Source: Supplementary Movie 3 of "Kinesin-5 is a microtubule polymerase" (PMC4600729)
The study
The authors use purified proteins, with no cells, to ask how the mitotic motor kinesin-5 interacts with microtubule plus ends and whether it affects microtubule dynamics. The motor is an engineered dimer (Kin5_18): the motor domain and neck linker of Xenopus laevis Eg5 fused to a coiled coil of Drosophila kinesin-1, without the tetramerization domain and tail.

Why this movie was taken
To watch microtubules as they polymerize with the motor present. Microtubules are extended from GMPCPP-stabilized seeds fixed to a coverslip, in 10 µM unlabelled tubulin with 20 nM GFP-tagged Kin5_18 at 32°C, and imaged by TIRF microscopy. The tubulin is unlabelled, so the greyscale signal is motor GFP; enough motor binds to show the whole microtubule. Single panel, 400 frames, with a printed clock from 0.0 to 199.5 s (about 0.5 s per frame). Scale bar 1 µm. Which filament the authors followed is not marked, and plus ends are not labelled.

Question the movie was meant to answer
What shape do microtubule ends have in the presence of kinesin-5, and does it change over time?

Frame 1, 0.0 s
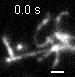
Microtubules here lengthen as GTP-tubulin adds to protofilament ends, mostly at the faster-growing plus end, and protofilaments join sideways into a stiff tube. Kinesin-5 motor domains bind along protofilaments and, with ATP, step toward the plus end. In cells, the Eg5 tetramer crosslinks and slides spindle microtubules. Kin5_18 has a single pair of motor domains and lacks the tetramerization domain and tail, so the experiment asks what plus-end-directed motors do to a growing end. Bound motors might hold neighbouring tubulins together, letting incomplete, curved protofilament sheets persist, or might leave the end blunt.

At the start, Kin5_18 already decorates several filaments along their length. One is nearly straight, as expected of a closed tube, and meets the end of a longer, dimmer one. The strongest motor signal lies where several filaments converge, probably from overlap, seeds or clustered motor. Two dimmer paths bend far more tightly than thermal motion would normally bend an intact microtubule: a hook above this cluster, and beside it an arc that seems to run from a motor-rich segment through faint stretches back toward the cluster. Each could be an open sheet or protofilament bundle, or a strained or tethered microtubule. Dim stretches may carry fewer protofilaments or motors, or lie above the TIRF field. One frame cannot show polarity, growth, or whether this curvature belongs to a growing end.

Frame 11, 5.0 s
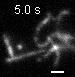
The strongest evidence for unusual microtubule structure is a curved path that holds its shape. The motor-rich segment beside the hooked filament seems to continue through dimmer stretches into an arc a little over a micrometre across, which turns back toward the cluster. Thermal fluctuations should not keep an intact, unconstrained tube this bent, so it is probably an open sheet or a bundle of few protofilaments, perhaps stabilised by Kin5_18, although a tube strained between attachments could look similar. The arc's gaps fill and fade while its path stays put, so they reflect changing motor occupancy or height above the glass rather than assembly.

The straight filament's free end swings and bends briefly around 2.5–3.5 s, then straightens, as a tube held near its other end would. No sustained growth is resolved; at typical rates, five seconds would add only about 0.1 µm. The late dimming affects most structures, so it does not by itself show motor release.

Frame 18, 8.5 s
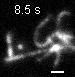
Kin5_18 now outlines the curved structures almost without breaks, and its signal moves along the arc rather than simply flickering. Motor-rich stretches shift from the upper segment down through the arc's dim middle and around its bend at roughly 0.12 µm/s, close to the 100 nm/s maximum reported for Eg5 stepping (PMC1716758). Such traffic needs a continuous track of uniform polarity and puts the plus end toward the arc's cluster-facing side. It cannot tell a tube from a sheet, because kinesin-1 can walk on a single protofilament (PMC3416812). The arc's path barely changes and its far tip does not clearly advance, so its middle fills by motors arriving, perhaps helped by the polymer settling closer to the glass, and not by new assembly. The hooked filament breaks into spots around 6–7 s, then reappears as a smooth curve, tighter than the arc's broad sweep, running back toward the cluster. Such persistent curvature favours open sheets or few-protofilament bundles, though anchored tubes remain possible.

The straight filament's free end swings about 0.3 µm by 8.5 s, with a slight bend and little length change, as thermal motion about a loose attachment would produce. The cluster and nearby filaments brighten from about 7 s, while the isolated spot changes little. Local motor accumulation is possible, but filaments moving closer to the glass or overlapping more would look the same.

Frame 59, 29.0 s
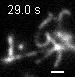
The clearest change is at the arc's base, where Kin5_18 now outlines a straight strand running from the brightest cluster to the bend. This strand is faint by 12 s, distinct by 22 s, and by 29 s it projects past its meeting point with the arc, while the link to the upper motor-rich segment fades. A growing end could cover only part of this half-micrometre in 20 s, so a filament pivoting or settling toward the glass probably contributes. Motor traffic keeps running through the arc toward this meeting point at about 0.1 µm/s, and motor signal on the strand seems to run out from the cluster toward the same place. Both plus ends may therefore lie there, on two filaments that join or cross, making the arc's continuity with the strand uncertain.

The arc keeps its sweep for 29 s although its middle dims again, so its shape outlasts local changes in signal. The hook loosens around 19–22 s and tightens again by 25.5 s: it is flexible but returns to a curve, as a partial sheet with intrinsic curvature, or a tethered tube, might. Neither far tip shows clear net growth. The straight filament still mainly swings, and the long filament's stretch nearest the cluster fades without proving depolymerization.

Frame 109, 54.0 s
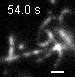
Kin5_18 walks along the long filament in one direction. A motor-rich patch leaves the brightest cluster at about 45 s and stays a single continuous track, covering about 1 µm by 54 s at 0.11 µm/s, near the maximum stepping rate reported for Eg5 (PMC1716758) and faster than expected plus-end growth here. Fainter motor signal on the same filament has run the same way since the start, so the plus end lies toward the straight filament, and a shrinking end that gathers motors is a less likely cause. Several motors moving together, or a small motor-coated tubulin fragment, could form the patch.

The arc again joins the upper segment around 37.5–41.5 s, and motors still pass from that segment into the arc, restoring the continuity I doubted at 29 s. A faint bridge intermittently links the segment to the hook. From about 34 s the cluster-facing strand and the arc's lower bend read as one smooth C, whose upper free end holds its place until 54 s: a tight curl without measurable growth. The hook is strongly curled around 37–47 s, opens around 50–53 s and is partly curved again at 54 s, while the arc's outer side fades, showing flexibility or lift from the glass but no closure into a tube.

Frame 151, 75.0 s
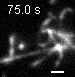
The curved lattice closes into a loop because its free end advances. From about 55 to 75 s the upper end of the C moves roughly 0.3 µm around the curve and meets the upper segment near 61–64 s, close to 0.017 µm/s, which suits tubulin addition. Kin5_18 streams toward this end at about 0.12 µm/s, so it is probably a plus end that keeps its curvature as it grows. The loop is just over a micrometre across. Such bending favours a sheet or few-protofilament bundle, although crossing filaments, or an end sliding in, could complete the loop. By 75 s motor signal favours its upper bend, as motors collecting toward that end would, and the rest fades without showing disassembly.

On the long filament the motor-rich patch keeps walking at the same speed and reaches the base of the straight filament by about 71.5 s, roughly 2 µm in 17.5 s. The filament behind it is continuous from 57.5 s, so a shrinking end is unlikely. Motor then concentrates at and beyond that junction, consistent with a plus end lying farther that way, though overlap there also adds signal.

The lower filament's free tip advances about 0.4 µm, plausible for plus-end growth, but its near part fades, so sliding or tilting remains possible. The hook stays strongly curled, with about 1.8–1.9 µm of visible contour.

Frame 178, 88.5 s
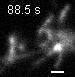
The hook straightens, the clearest change of a curved end so far. Its motor-rich outer part still curls at 77 s, a dim curved remnant lies beyond a straighter shaft at 79–80 s, and by 87–88.5 s the visible filament is nearly straight, with its length kept at about 1.9–2 µm. A curved sheet closing into a tube would straighten this way without losing polymer. The hook has loosened and re-curled before, so flexing or tilting is still possible, and the straight form needs to last.

The curved lattice reads most clearly as a ring. From 82 to 86 s, Kin5_18 traces a nearly closed loop just over 1 µm across, joined above to the upper motor-rich segment and below by a faint strand toward the cluster. Its outer side fills as motor signal walks down from the bright upper bend at roughly 0.15 µm/s, much too fast for tubulin addition, so this is motors filling polymer already present or just settled. An ordinary microtubule forced into this circle would store thousands of times thermal energy, which favours an open sheet or a few protofilaments with intrinsic curvature. A strained tube or crossing filaments remain possible.

The isolated spot dims from about 85 s, through motor release, bleaching or lift from the glass. The broad fading at 88.5 s is defocus, not motor loss or disassembly.

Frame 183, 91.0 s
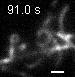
Kin5_18-coated filaments beside the cluster probably drop back toward the glass or into focus here, rather than growing. A haze at 88.5 s sharpens by 89.5–90 s into two motor-rich strands, one along the cluster and one angled above it, which meet at a tight bend by 91 s. More than a micrometre of polymer appearing in about a second is far too fast for plus-end addition. The bend could be another curved sheet or bundle, or simply crossing filaments. The straightened hook now reaches down to the upper strand and remains straight.

The ring is nearly closed at 89–89.5 s, then blurs as a strand emerges between it and the cluster. Its outline returns to much the same place, so most of this is focus, and nothing shows it closing into a tube.

The lower filament's tip, about 1.6 µm along its path at 75 s, is near 1.9 µm at 90 s. That is slow enough for plus-end growth, and continues an advance of about 0.7 µm since the start, although its visible end fluctuates with height. The isolated spot recovers after the refocusing, so its dimming was not bleaching, but probably height or focus.

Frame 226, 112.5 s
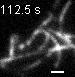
The curved lattice is uncoiling. Kin5_18 outlines a nearly complete ring just over 1 µm across at 94.5–98 s. From about 99.5 s the ring parts on its lower outer side, leaving a free end with a motor-rich tip, and by 105.5 s it is an arch whose outer limb is almost straight and reaches toward the isolated spot by 112.5 s. The ring was therefore probably a coil with touching or overlapping ends. The limbs account for much of its former contour, so this is chiefly a shape change. The outer tip advances about 0.4 µm in the last 7 s, faster than growth expected here. A curved sheet would straighten like this as its protofilaments close into a tube, but a sprung, tethered filament could too, and the limb needs to stay straight to support closure. A separate strand joins the arch's crown to the cluster, perhaps as a tether.

The filament I called the hook gives better evidence of maturation. It has not re-curled since it straightened near 87 s, and its tip now extends about 0.4 µm, from about 2 to 2.4 µm of visible length, at 0.018 µm/s, with motors moving toward that end. This is what a plus end would do after a curled sheet closed into a growing tube.

The upright filament's free end shows a small curl around 94.5–98 s, possibly a curved end extension, which weakens my reading of it as a simple tube.

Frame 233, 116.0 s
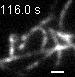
The opened curved lattice reaches the isolated spot and then flexes, so it remains pliable and has not clearly closed into a stiff tube. Kin5_18 signal bridges the remaining gap of roughly 0.3 µm within half a second, far too fast for tubulin addition, so the outer limb probably swung or settled onto the spot, or motor filled in a dim end. The limb stays nearly straight and in contact until about 115.5 s. By 116 s its motor-rich outer part has shifted sideways, away from the arch's interior, leaving a bend or gap beside the spot. The spot may be a seed or surface-bound motor that briefly held the tip; whether the tip is still attached is unclear.

The arch also broadens as its inner limb straightens toward the long filament. The strand I suggested as a tether separates from the crown at 116 s, so it may have released, or merely crossed there. This renewed bending weakens the case for closure, though a flexible, partly open sheet still fits.

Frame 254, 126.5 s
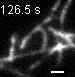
The curved lattice still keeps its bend while its outer end flexes, so closure into a stiff tube remains unlikely. Kin5_18 gathers near the outer limb's end, clearest at 119.5 s, and stays separated from the isolated spot by a dim gap through about 121 s. Motor signal then fills the gap, with a kink at 125 s that smooths into a continuous limb by 126.5 s. Bridging about 0.4 µm in a few seconds is too fast for tubulin addition, so the limb probably bent back or settled, or motors filled a dim stretch. The spot barely moves throughout, as a surface anchor would.

The upper motor-rich segment now continues more than a micrometre farther and runs nearly in line with the outer limb, while the inner limb branches off at the crown. This could be a sheet splitting into protofilament bundles, or two overlapping filaments, which weakens my single-coil reading. The sudden extension probably came down toward the glass. The suspected tether reappears around 121–123 s and fades again, so its loss at 116 s did not show release.

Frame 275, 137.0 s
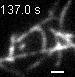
The curved lattice's outer limb lets go of the isolated spot and straightens. Through 133.5 s, Kin5_18 outlines a limb that still bends down to the spot. By 135 s the spot sits alone in the same place, and the limb points to the upright filament's free end, which it still appears to touch at 137 s. The limb remains about 2 µm long, so this is chiefly a swing rather than tubulin addition. It strengthens the idea that the spot was a surface anchor holding the tip, and some of the earlier bending was probably strain from that hold.

At 135 s the limb and upper segment form almost one straight line, with the inner limb branching at the crown. The inner limb also straightens, concentrating the turn there. That favours two crossing or merging filaments or a splitting sheet over my single coil. Straightening could reflect closure into a tube, but release alone could produce it. A motor focus at the crown at 130 s moves out along the outer limb at about 0.14 µm/s, so Kin5_18 walks toward the limb's free tip and that tip is probably a plus end.

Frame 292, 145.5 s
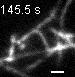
The curved lattice is settling into a straighter, branched form. The outer limb stays nearly straight for about 10 s after release, in line with the upper segment: the persistence I asked for as a sign of closure into a tube. It is only modest support, because the limb's tip rests against the upright filament's free end and may be held there. Kin5_18 concentrates at that tip from 138.5 s and largely stays, as motors walking out along the limb and arriving at a plus end would, though overlap or bridging between the two ends could also add signal.

The inner limb still curves down to the long filament at 141 s, then straightens by 142.5 s. Its foot shifts roughly 0.3 µm toward the cluster and projects slightly past the long filament, suggesting a crossing contact that slips or pivots. Outer and inner limbs still merge smoothly at 140 s, so a sheet splitting at the crown remains possible alongside crossing filaments. The outer limb shows no clear net lengthening, and the long filament's fading by 145.5 s does not show disassembly.

A further filament below the upright's base, faint until about 138 s, brightens along its visible length by 145.5 s. It probably settles toward the glass, since growth would extend it from one end.

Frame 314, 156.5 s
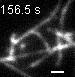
The curved lattice has not closed into a stiff tube: it bends again, which weakens my reading that it was settling straight. The inner limb alternates between nearly straight (147.5, 151 and 154.5 s) and bowed (149, 153 and 156.5 s), as a flexible sheet or a filament buckling between two contacts would.

Meanwhile the crown drifts about 0.2–0.3 µm toward the upright filament, mostly after 149 s, and the outer limb's tip shifts by a similar amount. Tubulin addition could match that speed at the tip, but the limb keeps about the same length below the branch, so the lattice is mainly sliding or being drawn across. Kin5_18 runs along the outer limb from the crown to the contact at about 0.12 µm/s, and its two bright spots there merge from about 153 s. The limb's plus end therefore most likely lies at the contact, where arriving motors, overlap of the two ends and motor-mediated bridging could all add signal.

The upper segment still branches smoothly from the crown, leaving split sheet versus crossing filaments unresolved. The filament that settled below the upright's base carries motors toward that base, so its plus end points there. A short strand below the cluster also flexes into a curve by 154.5 s, possibly another pliable end.

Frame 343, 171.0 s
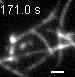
Kin5_18 is probably collecting where two filament ends now meet. At 156.5–159 s the upright filament still projects past its contact with the outer limb. From 161.5 s the contact compacts and shifts about 0.2 µm toward the upright's free end, and from 164 s it stays a single bright spot. The spot is still bright at 171 s, when the adjoining limb has dimmed, so a general brightness change cannot explain it. Motors step along the outer limb toward this contact, so arrival at the limb's plus end is the simplest source, but closer overlap of the ends, or the limb lifting from the glass, could add to it.

The curved lattice remains pliable. Its inner limb is nearly straight around 164–166 s, with the turn concentrated at the crown, then bows gently by 168.5–171 s while its foot stays on the long filament. This favours bending between two contacts over progressive closure into a tube. Neither limb clearly lengthens. Motors move up the inner limb, and more faintly down the upper segment, so both feed the crown. A plus end that had split in two would send motors the other way along one branch. The crown is therefore more likely two filaments or bundles of like polarity crossing or merging.

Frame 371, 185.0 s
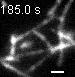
The curved lattice stays flexible between fixed contacts, with no lasting closure into a stiff tube. Its inner limb is bowed at 175.5 s, nearly straight at 178 and 182.5 s, and bowed again by 185 s, while the crown and the foot on the long filament barely move. The turn is often confined to a sharp corner at the crown, and the inner limb does not project beyond it. Motors still climb the inner limb toward the crown, so this limb may be a separate filament whose plus end is held there, or may continue into the outer limb.

Kin5_18 stays concentrated where the outer limb meets the upright filament for all 14 s, while motors keep arriving along the limb. The contact is therefore stable, and plus-end accumulation is well supported, though overlap would still add signal.

The isolated spot resolves into a streak of roughly 0.8 µm by 178 s, so it is probably a short filament or seed rather than a motor aggregate. The lower filament meets its neighbour at 175.5–178 s and then fades back, a flicker of its outer part. Over the whole movie, though, its tip has advanced more than a micrometre at under 0.01 µm/s, and motors walk toward that tip, so it is probably a growing, nearly straight plus end.

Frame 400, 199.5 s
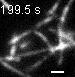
Kin5_18 now seems to mark the outer limb's own plus end, rather than only its overlap with the upright filament. The contact is a compact spot until about 192 s. From 194.5 s it lengthens along the limb's direction, and by 199.5 s a dim gap separates it from the upright filament. Motors meanwhile move up the inner limb and out along the outer limb at about 0.1–0.14 µm/s toward this spot, so motors queuing back from an end would look like this. A limb that slips across the upright by a few tenths of a micrometre could contribute.

The inner limb bows at 187.5 s, is nearly straight around 190–194.5 s, then bows again by 197 s. At 197–199.5 s the upper segment fades short of the crown while the two limbs form a smooth arch with motor traffic in one direction. This favours inner and outer limbs being one filament and weakens my suggestion at 185 s that the inner limb is separate, although dim gaps have been transient before.

The lattice thus ends the movie bent and pliable. It has changed from ring to arch without lasting closure into a tube, which fits a persistent open sheet or protofilament bundle, but tethered tubes are not excluded.

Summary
In this assay GTP-tubulin extends microtubules from stabilised seeds, while Kin5_18 binds along protofilaments and steps toward plus ends. At 0 s Kin5_18 outlined two curved structures, an arc and a hook, beside straighter filaments. Motor signal streamed one way along most filaments at about 0.1–0.15 µm/s, which reveals polarity: plus ends lay toward the curled ends, the hook's tip and the lower filament's tip. The free end of the curl advanced slowly and met the upper segment near 61–64 s, giving a ring just over 1 µm across. The ring parted from about 99.5 s and became an arch by 105.5–112.5 s. Its outer limb apparently caught on the isolated spot, let go by 135 s and came to rest against the upright filament. The inner limb alternated between bowed and straight until the end.

The hook stayed curled, with some loosening, until about 77 s, straightened by 87 s and did not curl again. Its tip then grew at about 0.018 µm/s. The lower filament also lengthened, by over a micrometre. Abrupt extensions elsewhere were mostly swinging, sliding or settling toward the glass.

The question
The movie largely answers. With kinesin-5 present, some growing ends are strongly curved, and their shape changes with time. The hook is the best case: its visible length stayed near 1.9 µm while it went from curled (45–77 s) to nearly straight (87 s), then it elongated straight to at least 2.4 µm by 113 s. A curved sheet closing into a tube would do this. The ring at 82–98 s is a second curled end, but its opening was mainly a shape change and it remained bent at 199.5 s. Curvature this tight favours open sheets or protofilament bundles over intact tubes. However, protofilaments are unresolved, and crossings and tethers confuse the paths. A companion movie with the same motor shows an end bearing two curls, one rolling into a ring, before a straight filament extends past it, so the behaviour recurs. A companion movie with kinesin-1 shows a straight filament, but it is one example at another motor concentration. There is no motor-free movie, so the curvature cannot be firmly assigned to kinesin-5.

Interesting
First, Kin5_18 walked steadily along curled as well as straight lattice, including a patch that crossed the long filament at 0.11 µm/s (45–71 s). Kinesin-1 can walk on one protofilament (PMC3416812), so curled sheets may deliver motors to their own growing ends. I am confident of the direction and less so that the track was a sheet. Labelled tubulin and sparse motor labelling would test this.

Second, Kin5_18 stayed concentrated where the outer limb met the upright filament (164–192 s), then spread along the limb by 199.5 s, while motors kept arriving along the limb. Motors probably dwell at a plus end. A dimer might also bridge two filaments without the tetramerization domain. Confidence is moderate for the first and low for the second, because overlap also adds signal. Two-colour microtubules, with motor intensity compared against lattice intensity, would separate these.

Third, the arch's crown joined three strands. Motors fed it from both the inner limb and, more faintly, the upper segment, then ran out along the outer limb. That argues against a plus end splitting in two there and favours filaments or bundles of like polarity crossing or merging. The early arc also took motors from the upper segment, so its lattice may have broken when the ring opened. Cryo-electron tomography, or tubulin intensity per strand, could count protofilaments on each side.

